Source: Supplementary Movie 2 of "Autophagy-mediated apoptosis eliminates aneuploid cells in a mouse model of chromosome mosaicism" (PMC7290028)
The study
The authors make mouse embryos that mix normal and chromosomally abnormal cells, and follow both populations before, during and after the implantation stages. Abnormal cells come from embryos treated with reversine, a spindle assembly checkpoint inhibitor, during the four- to eight-cell division. The paper calls these cells aneuploid and controls diploid for simplicity.

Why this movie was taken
It is live imaging of a double-size (16-cell) chimera, made by aggregating a whole control eight-cell embryo with a whole reversine-treated one. Red is membrane-targeted tdTomato (mT/mG) in control cells; green is histone H2B-GFP in nuclei of reversine-treated cells. At the late blastocyst stage the trophectoderm was removed by immunosurgery, and the inner cell mass was embedded in Matrigel and cultured in IVC medium. Single panel, spinning disk confocal. Cultures were imaged for up to 72 h, with stacks every 20 min at 2.5 µm intervals; the period covered by these 28 frames, the planes shown and the scale are not stated.

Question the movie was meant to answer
How do the green and red cells behave over time in the cultured inner cell mass?

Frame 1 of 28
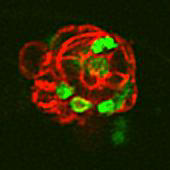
The inner cell mass of a mouse blastocyst, stripped of its trophectoderm, normally sorts into pluripotent epiblast inside and primitive endoderm on the surface. Matrigel supplies a basement-membrane-like matrix, which in similar cultures helps epiblast polarise into a rosette and open a lumen. Here two lineages share the tissue: control cells carry tdTomato on their membranes, while reversine-treated cells carry H2B-GFP on chromatin. Because reversine disables the spindle checkpoint, those cells probably mis-segregated chromosomes and now bear gene-dosage and protein stress. The experiment asks whether they persist, divide or are lost beside healthy neighbours; earlier work on mouse mosaics found aneuploid cells depleted from the epiblast by apoptosis.

At the start the mass is compact and mixed. Control cells form most of the visible outline, with curved, layered membranes around interior cells and a thin-walled swelling on one flank, perhaps a blebbing or damaged cell left by surgery. Only a few H2B-GFP bodies lie in view, mostly near the periphery, and they differ: some are compact and intense, one is lobed, one is diffuse and weak inside. A hollow one overlaps tdTomato, so it may be dying chromatin or material engulfed by a control cell. Faint GFP outside suggests shed debris. One frame cannot separate death from mitosis.

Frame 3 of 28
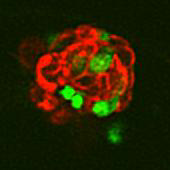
The reversine-treated cells are taking different courses within one mass. Deep inside, one H2B-GFP nucleus is now a broad, textured disc framed by control-cell membranes, and a fainter one lies beside it. Both look like intact interphase nuclei, and the first probably brightened by moving into the plane, so aneuploid cells still occupy the likely epiblast region.

Nearer the edge, the hollow H2B-GFP body became a crescent with a fainter fragment beside it, and two smooth, intense bodies now lie side by side. One of the two is the neighbour that was already separate in frame 1 and looked bilobed in frame 2; only the other stands where the hollow body was. The pair is therefore probably two neighbouring cells drawn together, not daughters or pieces of one nucleus. Chromatin condensing against the nuclear envelope in apoptosis could give the ring and crescent, but so could a nucleus cut near its edge, and the tdTomato overlap seen on the ring is absent from the body now in its place.

The lobed body below the surface shrank to one compact mass and then a dim spot, by clearance or by leaving the plane. Control cells have rearranged into a thick membrane arc on the flank, while the thin-walled swelling there has faded, favouring a damaged cell or bleb, or simply a focus change.

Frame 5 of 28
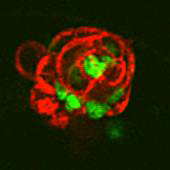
The inner cell mass keeps its layered organisation and looks tidier, although its outline is not yet rounder than at the start. Control-cell membranes trace an outer contour with a second, nested arc beneath it, as expected if flattened surface cells, probably primitive endoderm, are enclosing an epiblast core. No lineage marker or lumen confirms this.

Reversine-treated cells persist in both places. The interior H2B-GFP nucleus has grown brighter, hemmed in by control membranes with some tdTomato overlapping it, and a smaller, dimmer lobe of chromatin now touches it with a notch between them. The lobe could be part of a deforming nucleus, a micronucleus-like piece or a second nucleus edging into view; nothing is clearly fragmenting. Of the peripheral pair, one body stays dense while its partner has drawn out into a thinner, tapering shape along the core. That could be dying chromatin breaking down, or two intact neighbours flattening at different rates. Their neighbour near the surface looks broader and textured, more like an interphase nucleus.

The thin-walled swelling is back as a sharp ring, so its earlier fading was probably focus. Beside it, clumped tdTomato membranes suggest some control cells are also damaged or dying.

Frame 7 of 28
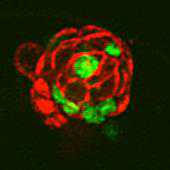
The reversine-treated cells look more viable here than I suggested earlier. The interior H2B-GFP nucleus has lost its side lobe and notch and is round again, with patchy chromatin inside a complete frame of control membrane. This fits an intact interphase nucleus and weakens the case for early death, so the lobe was probably squeezing or a change of plane.

At the periphery, the dense body has become paler and textured while its partner has lengthened along the core's edge. Dying chromatin rarely reopens like this, so an apoptosis reading of this pair now looks doubtful. Each can be followed back to its own body at the start of the movie, so they are more simply two interphase neighbours flattening at the surface than daughters of one division. Beside them, two grainy nuclei occupy a stretch of surface with little control membrane, so reversine-treated cells probably help form the outer layer.

One H2B-GFP body between core and outer layer went from faint to compact, bright and bilobed, which could be mitotic condensation, pyknosis or movement into the plane. The clumped control membranes on the flank persist, consistent with debris not yet cleared.

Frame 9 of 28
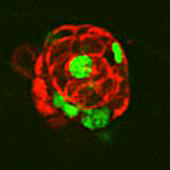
The inner cell mass is rounding up and sorting more clearly into a core and an outer layer, with both genotypes in each. Its length-to-width ratio in this plane falls from about 1.12 to 1.04, and control membranes form a smooth, nearly continuous arc beneath the core, with the lower H2B-GFP nuclei outside it. This strengthens the idea that some reversine-treated cells occupy the primitive endoderm position, though identity remains unproven.

The bilobed H2B-GFP body first rounded up and showed some texture, then became a smooth, bright bar against the outer control membrane, with a dark space on its inner side. That makes pyknosis less likely; it could be a metaphase plate seen edge-on or a nucleus flattening into the surface layer, and separating daughters would decide.

The core H2B-GFP nucleus stays round, unfragmented and the same size, so that cell is alive for now; its H2B-GFP has brightened, which could be chromatin starting to condense or better focus. In the lower cluster, nuclei bulge outward and show bright specks, which could be mouse chromocentres or early fragmentation. Of the neighbouring pair, one is again compact and bright, so brightness alone is a poor guide to its state.

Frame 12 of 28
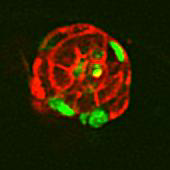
A reversine-treated cell in the core enters mitosis, and dying chromatin then appears in its place. Its round H2B-GFP nucleus condensed within one frame, losing about a third of its area, into a knobbly ring with projecting chromatin and a central hole, as expected for prometaphase or a plate seen end-on. One frame later the ring was gone: a compact, irregular body lay near its place, beside two smooth, dense balls and a faint, grainy patch. One bright ball, weak remnants and the patch remain. Death during or just after a faulty division is plausible for missegregated chromosomes, and in similar reversine chimeras dying cells broke up and control neighbours engulfed the debris (PMC4820631). However, an end-on plate would send its daughters out of this plane, and the balls overlapped tdTomato as soon as they appeared, so they could be older remains already inside a control cell. The faint patch is larger and softer than the balls; it could be a daughter or a neighbouring nucleus.

The outer cells fare differently. The bar-like H2B-GFP nucleus stayed single and curved along the surface, so my metaphase-plate suggestion now looks unlikely; it is probably a flattened nucleus in the primitive endoderm position. The paired nuclei beneath the core also lie flatter and persist. The thin-walled swelling is gone, and the clumped control membranes have flattened against a smoother outline. Core control membranes partly converge, possibly early rosette organisation, with no clear lumen.

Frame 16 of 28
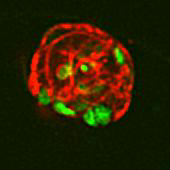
The two positions are diverging: reversine-treated cells keep nuclei in the outer layer, while some of their chromatin in the core looks like apoptotic remains. Dense H2B-GFP balls recur there, and by now one sits in a small dark space enclosed by tdTomato membrane. This strengthens the case for engulfment by control neighbours, a known way for mouse blastocysts to clear dying cells (PMC8085119), though membrane wrapping alone does not prove uptake. A paler body nearby is different: it has been present since the balls appeared and is now about three times the ball's area, oval and grainy, so it is more likely a nucleus partly in the plane than debris, despite its tdTomato edge. Weak core patches could be remnants or out-of-focus nuclei.

One control cell briefly rounded into a large sphere, with that paler body pressed against its edge, then was lost from view; probably it rounded for mitosis, but control chromatin is unlabelled. Core membranes then converged for a moment but are now irregular, so my rosette suggestion is not yet supported.

Outer H2B-GFP nuclei persist, flattened or textured; one that became compact soon looked grainy again, so brightness there does not signal death.

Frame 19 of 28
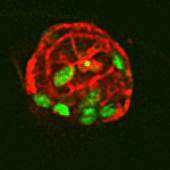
The core is becoming better organised: control membranes now radiate from a point near its middle, and a new continuous membrane line closes it off from the cells below. This revives my rosette suggestion, though polarity is unlabelled and the dark spaces could be cell interiors rather than lumen. A small dense H2B-GFP ball persists at the convergence point within clumped tdTomato, consistent with dead aneuploid chromatin being held or digested by control cells.

The paler core body has grown steadily in this plane into a large, oval, textured nucleus, so at least one reversine-treated cell in the core is alive. It could be a daughter of the cell that entered mitosis or a neighbour that has moved into view.

Aneuploid cells in the outer layer may be dividing. One nucleus showed a central hole beside a grainy neighbour; a frame later two compact bars lay apart with a dark gap between them; now both are grainy again, one of them as two stacked bodies. That order fits prometaphase, separating chromatids and decondensing daughters. It would require the original neighbour to have left the plane, so two adjacent nuclei turning edge-on fit too. Either way, the return of texture argues against death there.

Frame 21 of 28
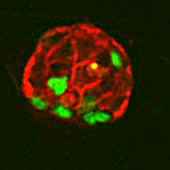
The surviving reversine-treated nucleus in the core is brightening and changing shape. Its oval, textured H2B-GFP nucleus first rounded, brighter on one side, then became an intense, angular mass with blunt projections. Such an outline can come from poorly aligned chromosomes in prometaphase or from early pyknosis, but the nucleus has barely shrunk, whereas the core cell that clearly entered mitosis lost about a third of its area in one frame. An intact nucleus coming fully into the plane and being squeezed by its neighbours is at least as likely. Separating daughters would support division; smooth, dense balls would support death.

Nearby, the small H2B-GFP ball persists and strongly overlaps tdTomato. A control-membrane outline closed around it and its surroundings, then the ball lay near that outline's edge. This favours dead aneuploid chromatin carried inside a control neighbour, though depth could mimic it.

The control membranes no longer meet at one point but outline separate polygonal cells, so the rosette was transient or only a plane effect. In the outer layer, the stacked nucleus blurred into grainy patches and now abuts its flattened neighbour, so division there remains unproven; H2B-GFP nuclei still persist.

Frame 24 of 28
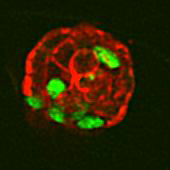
The surviving reversine-treated cell in the core has not divided or fragmented. Its angular H2B-GFP mass smoothed, reopened into a striped oval, then became a rounded body with a short protrusion, while its area in this plane stayed within about a tenth. The return of texture without separating daughters makes prometaphase unlikely; an irregular interphase nucleus turning or being deformed fits best, and early pyknosis would need clearer shrinkage.

The dead chromatin ball stayed beside a rounding control-membrane outline while its H2B-GFP fell by roughly a third, and its tdTomato overlap weakened in the last frame. This fits gradual breakdown inside a phagosome in a control neighbour, though it may be leaving the plane. A smooth control-cell sphere now adjoins that outline, probably rounded for mitosis, but without labelled control chromatin I cannot call them daughters.

Reversine-treated cells remain healthier-looking toward the periphery. The bar-like nucleus just inside the outer control membrane broadened into a long, textured ellipse, probably an intact nucleus turning into view. The abutting nuclei beneath the core now appear as one flattened profile, again without clear division.

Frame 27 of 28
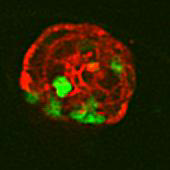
The control cells are drawing their membranes together near the middle of the core again, this time around narrow dark gaps. The convergence lasts over three frames, which strengthens the rosette idea; the gaps could be a starting lumen, but without polarity markers they could also be thin cell profiles. The smooth control-cell sphere gave way to this arrangement, as expected if a mitotic cell reintegrated, though no division was seen.

The surviving core H2B-GFP nucleus has kept nearly the same area, showed texture again and is now bright and lobed without fragmenting, which argues against pyknosis. An irregular interphase nucleus fits better than prometaphase, which should have ended in a plate or daughters by now.

The reversine-treated cell near the opposite flank, which I called healthy-looking, became blocky, then angular and intense, and now leaves only a small, dim patch. Condensation followed by death is possible, but so is movement out of plane. Nearby, the dead chromatin ball has become a tdTomato-rich clump in which H2B-GFP has dropped to about half its earlier peak while tdTomato stays strong, as expected for continuing digestion of engulfed chromatin. Nuclei along the lower surface persist but look dimmer and patchier.

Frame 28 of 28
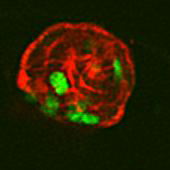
The surviving reversine-treated cell in the core ends the movie alive and probably in interphase. Its lobed H2B-GFP mass has become a smoother oval with patchy chromatin, with no sign of fragmentation. On the opposite flank, the dim H2B-GFP patch has given way to a slender, slightly brighter profile lying along the outer layer, much like the bar this cell showed there earlier. My suggestion that this cell had died now looks doubtful; an intact, flattened nucleus returning to the plane is more likely.

Control membranes still converge in the core, but the narrow gaps between them have largely closed into thick contact lines, so they were probably not a stable lumen. The tdTomato-rich clump keeps only weak H2B-GFP, consistent with continuing digestion of engulfed chromatin.

Overall, control cells fill most of the core in this plane, while several reversine-treated nuclei persist at the surface. This fits selective loss of aneuploid cells from the epiblast position, but a single plane without lineage or death markers cannot prove it.

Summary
The cultured inner cell mass mixes control cells with reversine-treated cells, which probably carry gene-dosage stress. An uneven, already layered aggregate (frame 1) rounded up between frames 6 and 11, as a thin-walled swelling was lost and clumped control membranes flattened, leaving a smooth mass with a core and outer layer. If the frames are consecutive 20-min stacks, this covers about 9 h, but the interval is not confirmed.

In the core, one round H2B-GFP nucleus (frames 3–9) condensed into a mitotic ring, losing about a third of its area (frame 10), and dense balls appeared one frame later (frame 11). They overlapped tdTomato from the start. One lay in a membrane-bound space (frame 16) and lost about 60% of its H2B-GFP between frames 21 and 28 while tdTomato stayed strong, which fits apoptosis and digestion by a control neighbour. Another reversine-treated nucleus, a pale body from frames 11–12 and clear by frame 19, was intact at frame 28.

Reversine-treated nuclei persisted in the outer layer, some flattened as expected for primitive endoderm. Control membranes converged in the core in frames 19 and 25–28, but no stable rosette or lumen was established.

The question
The movie answers it partly. Control cells stayed abundant, enclosed most of the mass and filled most of the visible core, although reversine-treated cytoplasm is unlabelled. Reversine-treated cells differed by position: in the core, at least one entered mitosis and probably died and was taken up (frames 10, 11, 16, 21–28), while another survived (frames 12–28); at the surface, several persisted (frames 7, 16, 21, 28). This suggests preferential loss from the epiblast position, but the core sample is one or two cells. One surface nucleus may have divided (frames 17–19), but I saw no confirmed completed division in either population, so relative proliferation is unanswered. With no death or lineage marker, and nuclei apparently leaving and entering the plane, losses cannot be counted.

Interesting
1. Death followed directly on mitosis. The core nucleus went from ring to dense pieces within one frame (10–11). In the study's other cultured chimera, a metaphase-like plate was likewise followed by small fragments. Missegregation in this division could trigger death, as in checkpoint-impaired cells elsewhere (PMC4506520). Confidence is moderate, because daughters could have left the plane and the balls could be older. Full stacks with a caspase reporter would decide.

2. Control cells may clear dead aneuploid neighbours. The ball overlapped tdTomato from frame 11, lay in a membrane-bound space at frame 16, and later lost H2B-GFP but not tdTomato. In similar chimeras control neighbours engulfed such debris (PMC4820631). Confidence is moderate; depth overlap could mimic it. Three-dimensional tracking with LAMP1 staining, or blocking phagocytosis, would test it.

3. Surface reversine-treated nuclei cluster along one side, where the control outline is weak. This could be a coherent patch left from aggregation, or better survival in the primitive endoderm position. The tolerance reported in mouse embryos is for trophectoderm (PMC11627504), so the second idea is a guess. GATA4 or SOX17 staining, and chimeras of two untreated embryos, would separate these.

4. The surviving core nucleus could be a daughter of the mitotic cell or a neighbour. Its largest section is about two-thirds that of the nucleus before mitosis, as a daughter would be, but a faint second nucleus already lay in the core in frames 1–5. Its later changes of shape came with little change in area, so they give no good evidence of mitotic delay. Single-nucleus tracking in full stacks would settle it.

